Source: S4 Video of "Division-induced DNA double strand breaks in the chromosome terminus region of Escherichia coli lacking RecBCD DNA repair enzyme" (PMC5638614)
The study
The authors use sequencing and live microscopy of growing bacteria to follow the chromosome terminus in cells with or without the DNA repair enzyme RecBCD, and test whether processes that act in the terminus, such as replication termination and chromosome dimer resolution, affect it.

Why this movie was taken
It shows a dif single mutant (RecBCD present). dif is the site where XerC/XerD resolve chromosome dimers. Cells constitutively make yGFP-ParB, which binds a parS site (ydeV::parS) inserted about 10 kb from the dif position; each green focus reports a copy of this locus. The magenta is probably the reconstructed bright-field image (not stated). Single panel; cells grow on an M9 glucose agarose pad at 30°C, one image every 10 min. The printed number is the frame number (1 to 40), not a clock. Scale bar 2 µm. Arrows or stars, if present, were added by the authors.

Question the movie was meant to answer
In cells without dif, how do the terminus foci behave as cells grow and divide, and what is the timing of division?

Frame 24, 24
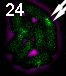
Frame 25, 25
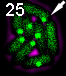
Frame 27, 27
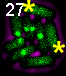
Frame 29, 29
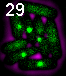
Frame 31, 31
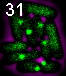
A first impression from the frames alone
Both daughters of one division lose the terminus focus, one after the other, with a brief single-focus stage. Seen: two close foci at the septum at 24, one focus beside the upper daughter's new pole at 25, none in either daughter at 26, and none clearly regained by 40. The focus at 25 is not obviously larger than ordinary single foci, so both copies piling into the upper daughter is possible but not favoured. Inference: a joined terminus was broken at or near septum closure, and the two ends lost ydeV::parS at different times. This could reflect two breaks, different distances from break to parS, or different degradation start times. Known: parS cannot be remade, so a lasting absence means loss. The authors' stars suggest they noted the loss; the order and the one-frame lag are the less obvious part.

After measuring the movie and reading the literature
Both daughter cells lose their chromosome-end spot
In one of eight divisions counted in a movie of bacteria that cannot separate linked chromosomes, both daughters permanently lost the tagged end of the chromosome, as the authors report, but the apparent ten-minute gap between the losses is no longer than gaps seen in three of the seven normal divisions, where the missing spot came back.

Cells without dif cannot resolve chromosome dimers, and a dimer caught in the closing septum can be broken. The reader singled out one division in which both daughters lose the terminus focus, apparently ten minutes apart. The tests that would prove a stagger (faster imaging, z-stacks, unsaturated copy counts) cannot be run on this movie, and the one control that can be run came out against it.

What is seen: of eight divisions I could follow to frame 31, one ends with no focus in either daughter and seven keep both. In that one, two close spots lie at the septum at frame 24 and one sharp focus (contrast 134) sits beside the upper daughter's new pole at 25. From 26 to 40 neither starred cell exceeds contrast 57, while most sharp foci in normally bright frames score about 95 to 145. A bright spot touching the lower starred cell at 37, 38 and 40 is best given to its neighbour, but that neighbour's focus flickers and shifts by about nine pixels, so some doubt remains.

The order rests on one missing focus in one frame. In three of the seven normal divisions, one daughter shows a weak spot (53 to 79) for one or two frames around separation and then regains its focus. The lower starred daughter at 25 scores 58, inside that range. Its diffuse green is already high, which favours early loss, but that signal proved unreliable in cells with known drop-outs. Saturation prevents testing whether the upper daughter held both copies.

Other movies give no rule. Each of two shows one double loss: S5 within one interval, S7 in a sick cell, four frames apart by the authors' stars. Both are ftsKΔCTer recB, not dif.

The cause is not seen. The paper attributes this movie's event to dimer breakage after a long delay, and Fig 3E shows the outcome in dif recB on alternate frames. Table 1 gives 15.2% focus-less dif cells against 0.6% in wild type. One point against reading too much into the delay: the upper-left cell took about as long from birth to division and kept both foci, so what marks the arrowed cell is its long constriction.

My conclusion is dimer breakage, as published, in one observed event. The order is unreported in what I read but marked by the authors' single arrow at 25. Two breaks, unequal distances and different degradation starts are untested.

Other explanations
(1) Real staggered loss, lower copy before frame 25 and upper before 26 (about 20%). For: lower daughter never clearly recovers; its diffuse green at 25 is already high (median 107, against 56 in a neighbour with a focus and 89 in the upper daughter); S7 has an annotated sequential case. Against: 58 is within the drop-out range, diffuse signal is not a reliable marker, S5 shows no order. Two breaks, unequal distances and different degradation starts cannot be separated. (2) Both copies entered the upper daughter, then were lost (about 10%). For: saturation hides copy number. Against: ordinary size and integral. (3) Only prolonged loss of focus plane (about 5%). Against: 15 successive frames in two cells, while identified drop-outs last 1-2 frames. (4) The lower cell regained its focus at 37 (about 10%); see the (50,52) spot. (5) Breakage at division without a dimer (not excluded; no test in this movie).

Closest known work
Nearest: PMC5638614 (source; opened): same event, cause and delay; only the order of the two losses is left over, and it is not established here. PMC5862497 (opened, passages): about 15% focus-less cells in ftsKΔCter ascribed to guillotining of dimers; recB and recA lose a focus in one daughter at division; no order between daughters in the passages read. It cites Hendricks et al. 2000 on guillotining (not opened). PMC8443446 (opened, passages): a Cas9 break with RecBCD processing ejects ParB and the focus returns only with recombination; a designed break, not a septum break. PMC5391129 (opened, passages): dimers, FtsK and separation of dif copies; no focus loss in the passages read.

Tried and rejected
Copy counting from integrated intensity at 24-25: rejected, since frame 25 foci are saturated and frame 24 is dim and scaled differently. Diffuse green as a clock for parS loss: rejected, since scaling changes between frames and the diffuse level does not fall consistently when drop-out cells recover. Treating the one-focus stage as specific to the broken division: came out against, 3 of 7 normal divisions show a similar stage. Recovery in the lower starred cell at 37-40: judged the neighbour's focus, not excluded. Repeated frames: none identical.

